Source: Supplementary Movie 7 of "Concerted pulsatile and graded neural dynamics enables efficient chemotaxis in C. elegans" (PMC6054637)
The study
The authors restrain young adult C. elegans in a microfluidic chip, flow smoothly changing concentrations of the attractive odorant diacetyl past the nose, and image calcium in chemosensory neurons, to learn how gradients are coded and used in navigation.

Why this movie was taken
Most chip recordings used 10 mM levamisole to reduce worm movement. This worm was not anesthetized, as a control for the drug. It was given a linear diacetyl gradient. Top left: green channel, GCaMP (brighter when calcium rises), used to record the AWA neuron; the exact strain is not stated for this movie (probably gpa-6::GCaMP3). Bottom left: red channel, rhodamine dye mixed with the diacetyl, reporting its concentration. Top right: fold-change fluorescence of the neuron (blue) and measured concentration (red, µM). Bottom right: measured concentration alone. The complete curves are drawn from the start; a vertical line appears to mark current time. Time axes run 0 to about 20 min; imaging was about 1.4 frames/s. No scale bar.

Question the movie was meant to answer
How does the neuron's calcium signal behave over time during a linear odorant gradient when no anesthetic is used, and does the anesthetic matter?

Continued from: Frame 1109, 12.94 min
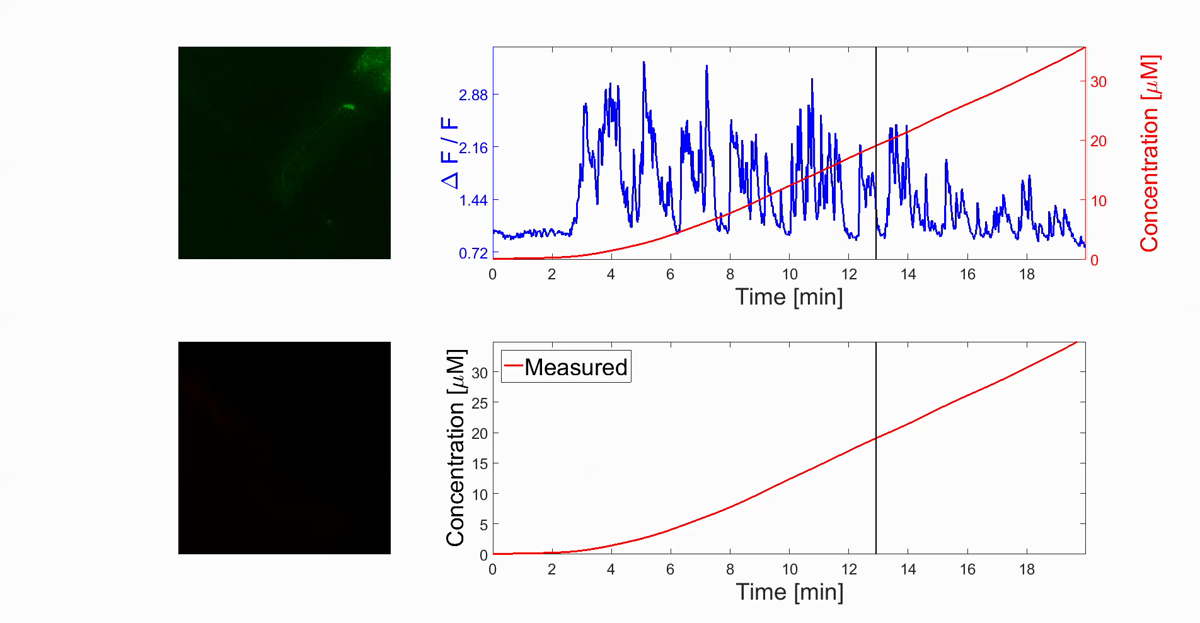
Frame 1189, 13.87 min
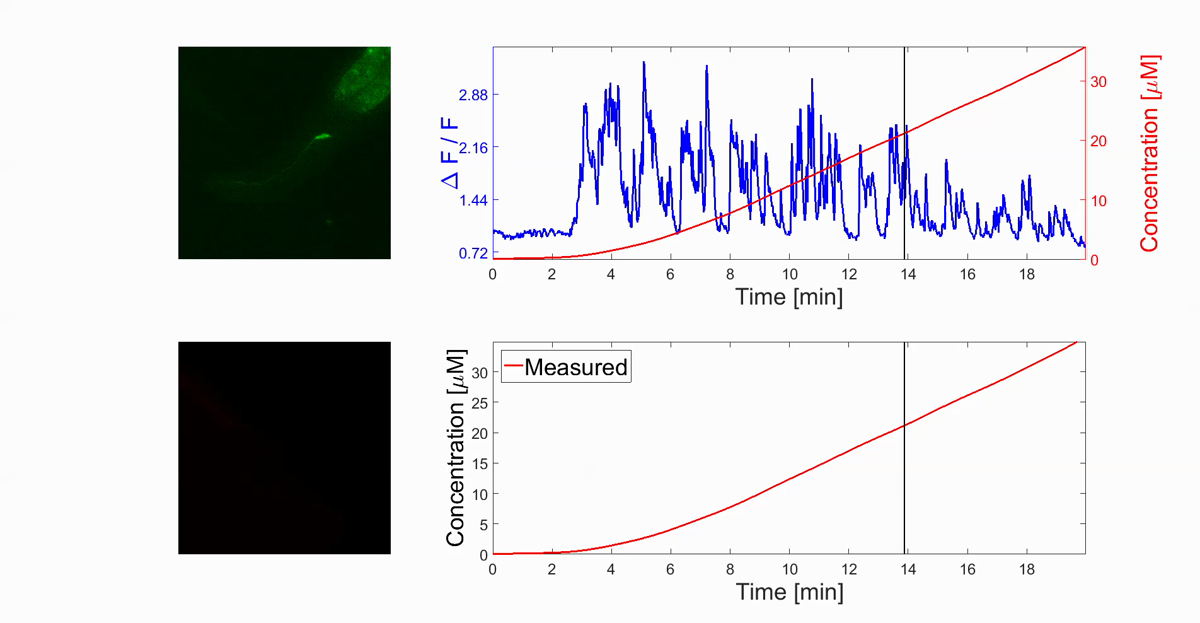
AWA stays silent for about 15 seconds, then fires a new burst of calcium pulses. GCaMP stays near 1 until about 13.2 minutes, then climbs to about 2.4 by 13.4, when the cell body and almost the whole dendrite light up. At least one more peak of similar height follows near 13.6, and the signal remains above baseline after that.

Diacetyl climbs steadily from about 19 to 21 µM, so AWA still restarts without a measured odor jump. The pulses now reach only about 2.4, compared with 3.3 earlier, so sustained odor may be weakening the response, although bleaching could contribute.

The head is curled toward side two during the silence and has uncurled by the first peak. AWA then stays active through a retreat and a renewed bend, but that bend is toward side one. Posture alone still cannot be said to dictate firing, yet the side of the bend matters more than its size: one strong bend goes with silence, the opposite one with activity.

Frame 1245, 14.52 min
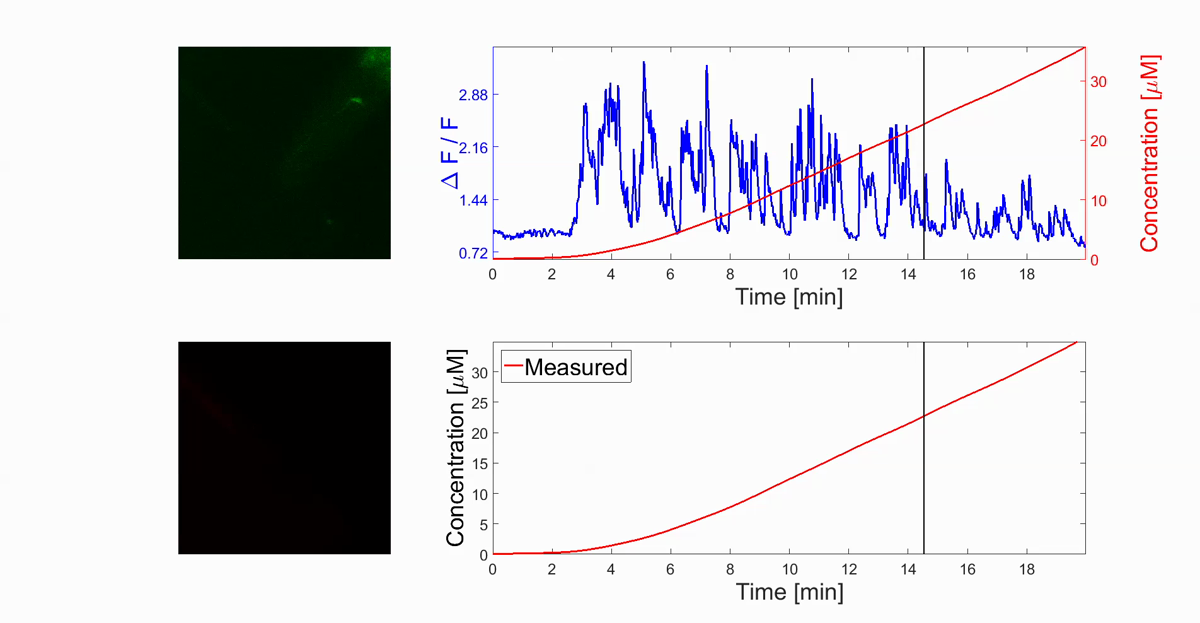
AWA fires one more full pulse, then lets the burst run down. GCaMP peaks near 2.4 at about 13.97 minutes, when the cell body and much of the dendrite shine, then drops within seconds. A weaker bump to about 1.6 near 14.3 follows before the signal falls close to baseline. Diacetyl climbs steadily from about 21 to 22.7 µM, so negative feedback probably strengthens over the burst until only small regenerative events escape it.

The worm pulls back, pushes forward, then retreats again. Between 14.20 and 14.30 its posture and the gut's focus barely change while AWA brightens slightly, so the weak bump is probably real calcium activity. The low values are probably real too: the last retreat takes most of the gut out of view, but AWA's resting brightness was no lower in earlier retreats, including those before odor arrived.

The slope is still about 2.3 µM per minute, but that is now only about 10% of the concentration per minute, half the fraction at 11 µM. If AWA senses relative change, this could contribute to weaker firing; adaptation and bleaching remain alternatives.

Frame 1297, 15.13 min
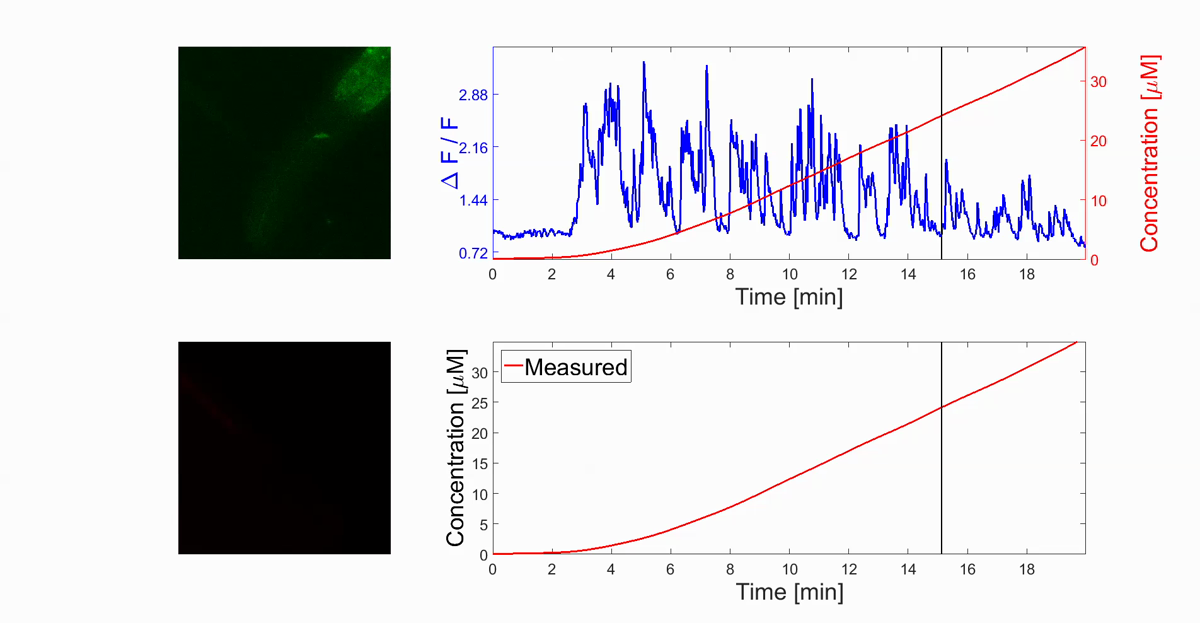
AWA fires one more brief pulse, so its burst was not quite over, and then falls silent for about 25 seconds. GCaMP jumps to about 1.8 near 14.6 minutes, when the cell body and nearly straight dendrite shine together, then drops within seconds and settles near 1 with only tiny bumps. Diacetyl rises steadily from about 22.7 to 24 µM, so measured odor explains neither the pulse nor the silence. Negative feedback has probably built up enough to cut even a lone regenerative event short. The silence looks real, because the worm moves forward into clear view while AWA dims.

The worm curls its head toward side two through most of the quiet period, repeating the earlier pairing. By 15.13, however, the curl has largely loosened while AWA is still near baseline, just before the plotted signal rises again. Here AWA firing cannot be what uncurled the head, at least as far as calcium reports it. Leaving that curl might instead release AWA, through motor or stretch feedback or through odor access, or the timing may be coincidental.

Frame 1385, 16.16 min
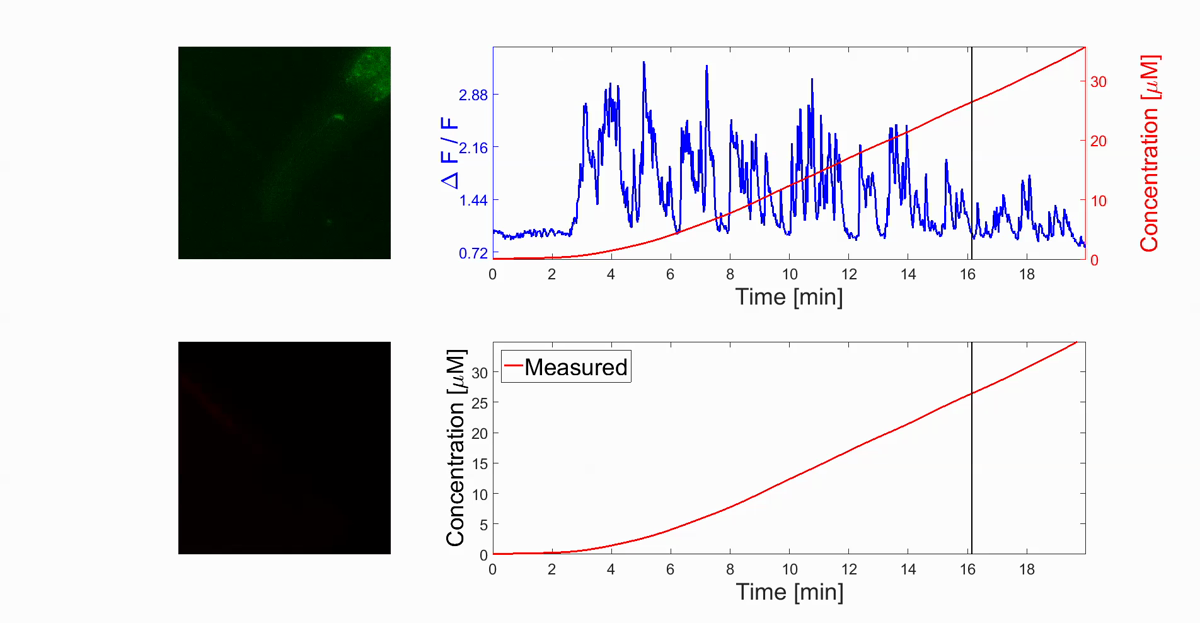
AWA fires a weaker pulse train and then shuts down again. GCaMP jumps from about 1 to 2 near 15.3 minutes, when the cell body and dendrite light up, and drops to nearly 1.1 by 15.5. Two smaller pulses of about 1.5 to 1.6 follow before the signal returns to about 1 by 16.1. Diacetyl climbs steadily from about 24 to 26.5 µM, so AWA can still restart itself, but each regenerative event now adds less calcium. Accumulating adaptation or the shrinking fractional rise in odor could explain this, as could bleaching.

The first pulse comes as the head leaves its curl toward side two and swings right through to a strong bend toward side one. That keeps leaving the silent-side curl as a possible release for AWA, but shows that straightness itself is not needed. The head stays bent toward side one as AWA and its dendrite dim by 15.47, so that posture does not hold AWA on, and this fall is probably real calcium shutdown. The last drop also looks real: the worm retreats, but the gut still in view keeps its brightness and texture.

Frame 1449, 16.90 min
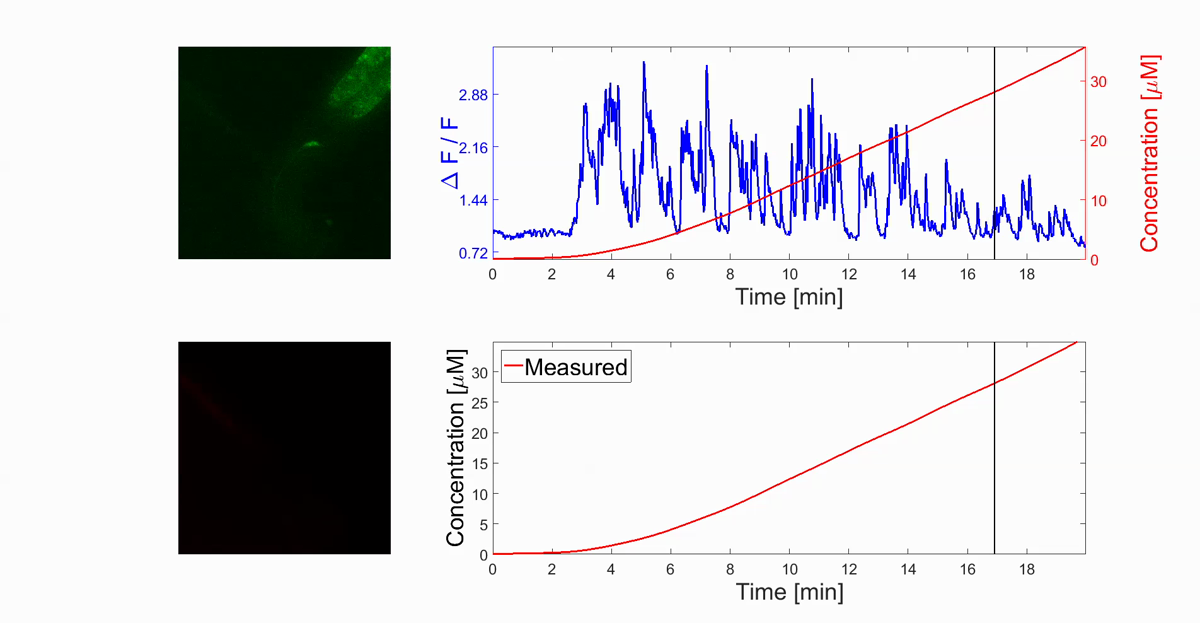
AWA manages one small calcium pulse, then goes quiet for most of the next half minute. GCaMP rises from about 1 to 1.4 near 16.35 minutes, when the cell body brightens and a thin dendrite shows, running into a head bent strongly toward side one. It falls back by about 16.5 and stays near 1 with tiny bumps. By 16.90 the cell body is slightly brighter again and the trace is just starting to climb. Diacetyl rises steadily from about 26.5 to 28 µM, so measured odor does not time these events.

The low signal is probably real silence, because the worm pushes forward into clear view. The head swings over and curls toward side two as the silence sets in, the same pairing again, but it is still strongly curled as AWA begins to recover, so uncurling is not needed to restart it.

Bleaching now looks unlikely to be the main cause of the weakening: quiet-period GCaMP remains close to its starting level while peaks have shrunk from 3.3 to 1.4. Adaptation or the smaller fractional rise, now about 8% per minute, fits better.

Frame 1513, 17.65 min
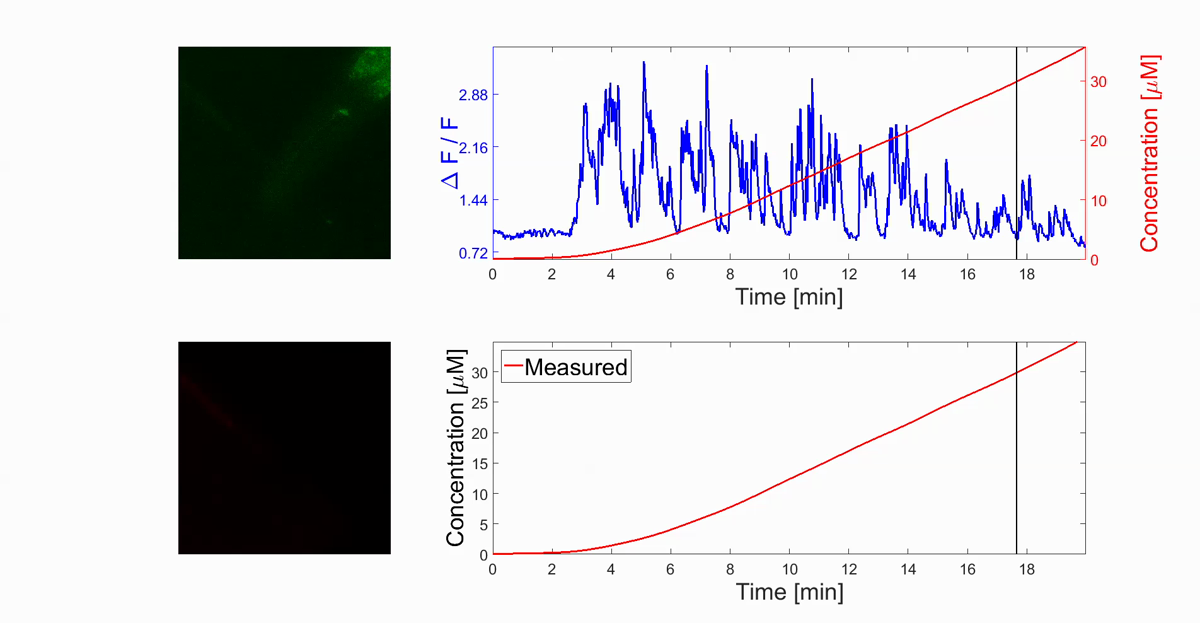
AWA produces another small calcium event, with weaker rises before and after its main peak, then returns to baseline. GCaMP climbs from about 1 to a peak near 1.5 around 17.2 to 17.3 minutes, when the cell body is brightest and a thin dendrite shows, then falls to about 0.9 by 17.65. The rise builds over roughly 20 seconds instead of jumping within seconds as earlier pulses did. AWA may therefore be summing a few small events, or responding without fully engaging its regenerative calcium channels. Diacetyl rises steadily from about 28 to 30 µM, so the weak firing comes with no measured drop in odor, consistent with adaptation.

The head leaves its curl toward side two as AWA brightens, but the signal is already rising while the head is still curled. AWA then fades by about 17.5 as the head bends toward side one, so a bend to that side does not keep it firing. The final fall is probably real, since the gut still in view stays bright as the worm retreats.

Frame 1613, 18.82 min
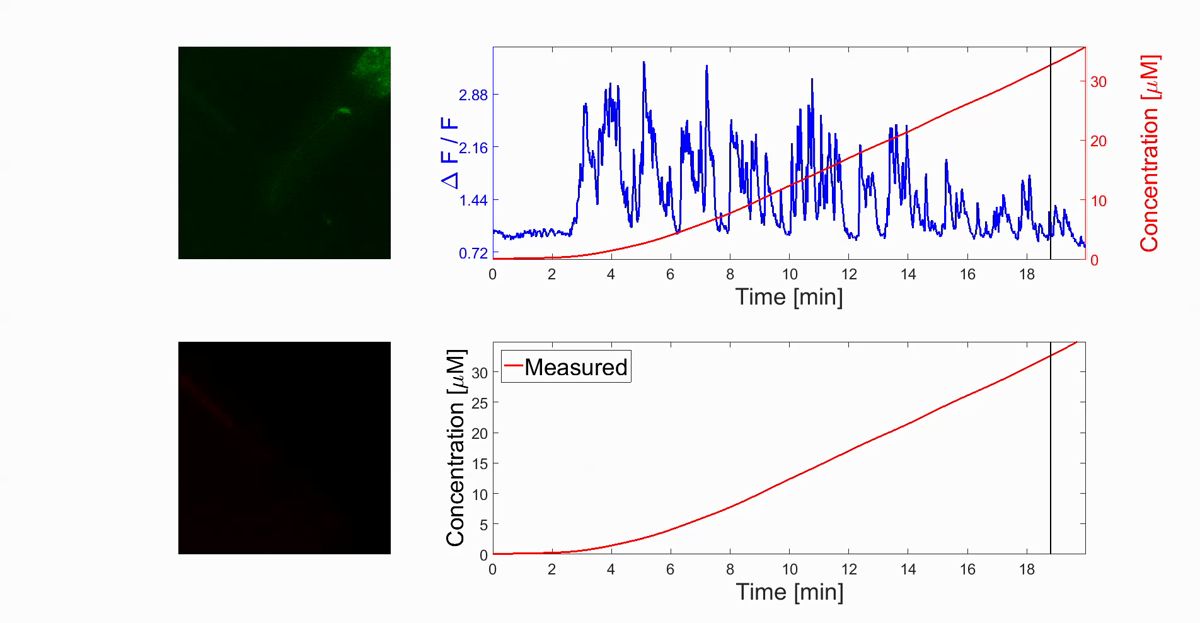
AWA regains some strength, firing a fast pair of pulses before falling back to near silence and then starting another small event. GCaMP jumps from about 0.9 to 1.7 by roughly 17.85 minutes, when the cell body and a long stretch of curved dendrite light up. It partly resets, peaks near 1.8 at 18.1, then drops to about 1.1 by 18.24. After roughly half a minute with only tiny bumps, it rises to about 1.2 to 1.3 by 18.82, and the cell body and thin dendrite reappear.

The pair exceeds the previous two events, so AWA's decline is uneven and the fast, probably regenerative response is not lost. Diacetyl climbs steadily from about 30 to 32.7 µM, so its fractional rise keeps shrinking and cannot by itself explain this rebound. The preceding weak activity may have let negative feedback partly recover.

The head is strongly bent during the first pulse, but toward side one, as in the tall early peaks, so this firing fits the one-sided pairing rather than breaking it. The second pulse comes with the head nearly straight. The drop at 18.24 accompanies a retreat, but AWA remains dim after the worm moves forward again, supporting real silence.

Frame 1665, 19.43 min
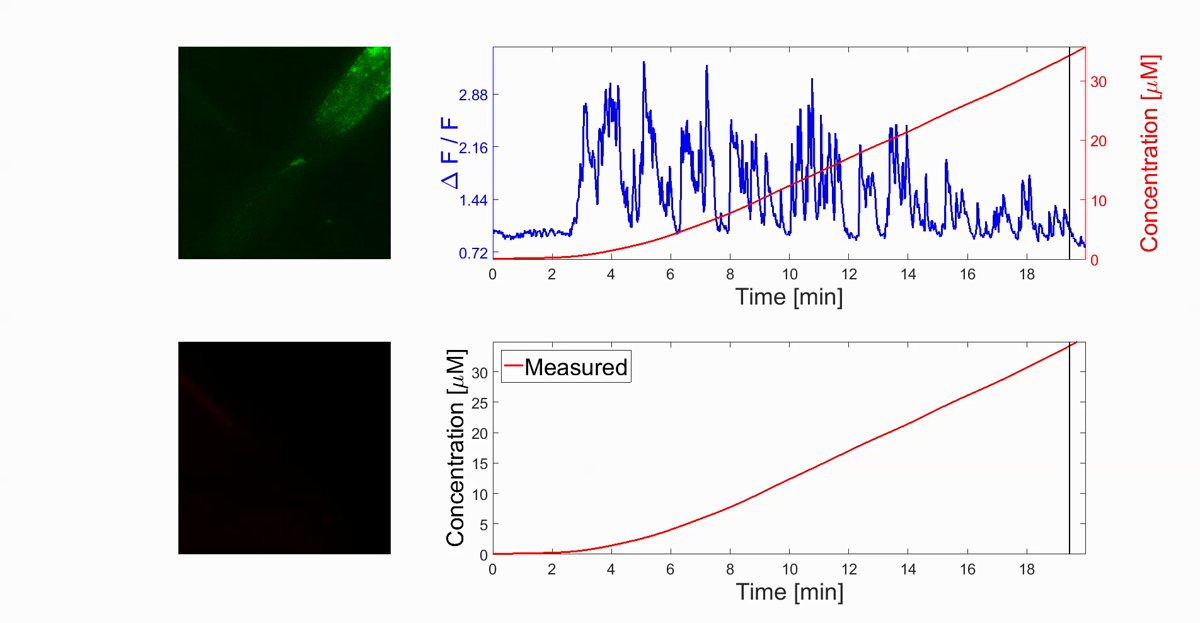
AWA manages two small calcium pulses about 20 seconds apart, without the fast pair's strength. GCaMP peaks near 1.3 to 1.4 around 18.95 minutes, dips to about 1, rises again to about 1.3 by 19.3 and is now falling. The cell body stays visible throughout, but only a faint stretch of dendrite shows. Diacetyl climbs steadily from about 32.7 to 34 µM, so the cell still restarts itself, though these events are barely larger than the early ripples and movement may shape them. The rebound at 18 minutes was therefore brief, and adaptation probably keeps most regenerative calcium entry suppressed, as the fractional rise falls to about 7% per minute.

The head stays strongly bent toward side one through both small pulses and straightens as AWA dims. This again puts firing on side one, but AWA also dips between the pulses without leaving that posture, so the bend does not set the pulses one by one. The gut comes further into view and stays bright during the final fall, which argues against general focus loss and favours a real decline in calcium.

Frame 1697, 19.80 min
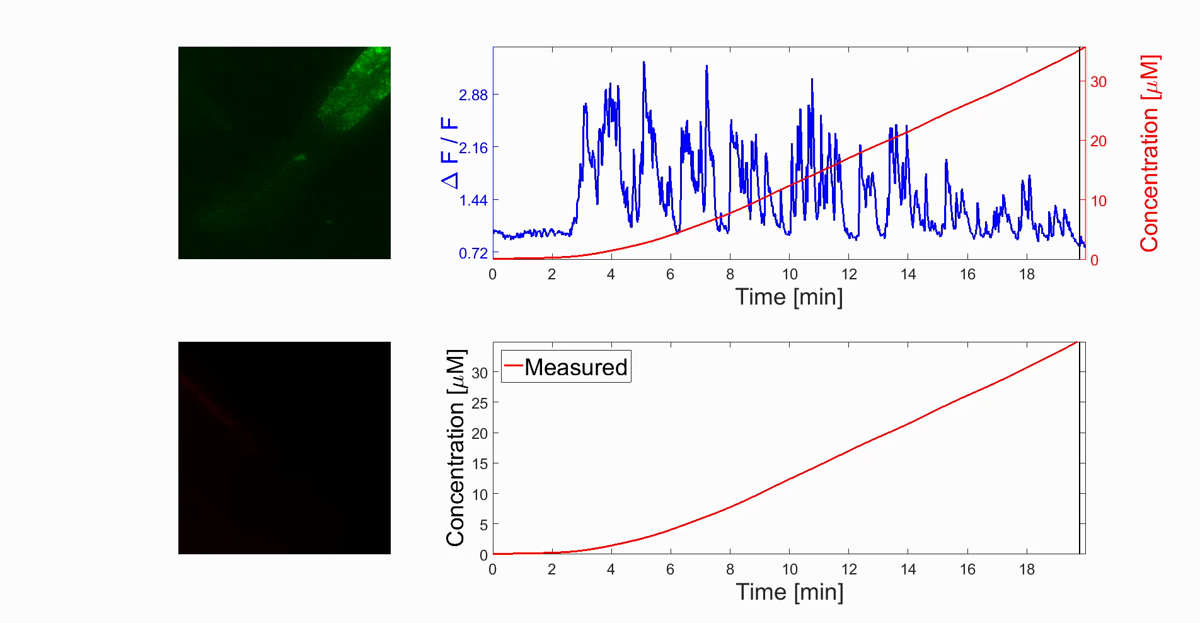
AWA ends the recording silent, even though diacetyl is still climbing, from about 34 to 35 µM. GCaMP slides from about 1.1 to between 0.8 and 0.9 without another pulse. The cell body stays visible but dims, and the faint dendrite barely shows. Adaptation probably now holds the cell below its regenerative threshold for longer, although the recording stops too soon to tell this from another pause.

The undrugged worm curls its head toward side two, then swings it over toward side one, and AWA fires during neither movement. Leaving the silent-side curl is therefore not enough to trigger a pulse now. The gut stays bright, which argues against general focus loss.

The signal now sits 10 to 20% below its starting level, so I should qualify my dismissal of bleaching: it may contribute modestly, as may lower resting calcium or tilt, but cannot account for peaks shrinking from 3.3 to about 1.3.

Over the whole gradient, AWA answered a smooth rise with repeated, weakening pulses, more often while the head was straight or bent toward side one than while it was curled toward side two. Levamisole is therefore not needed for pulsing, though subtler drug effects on timing or size would need a matched drugged worm.

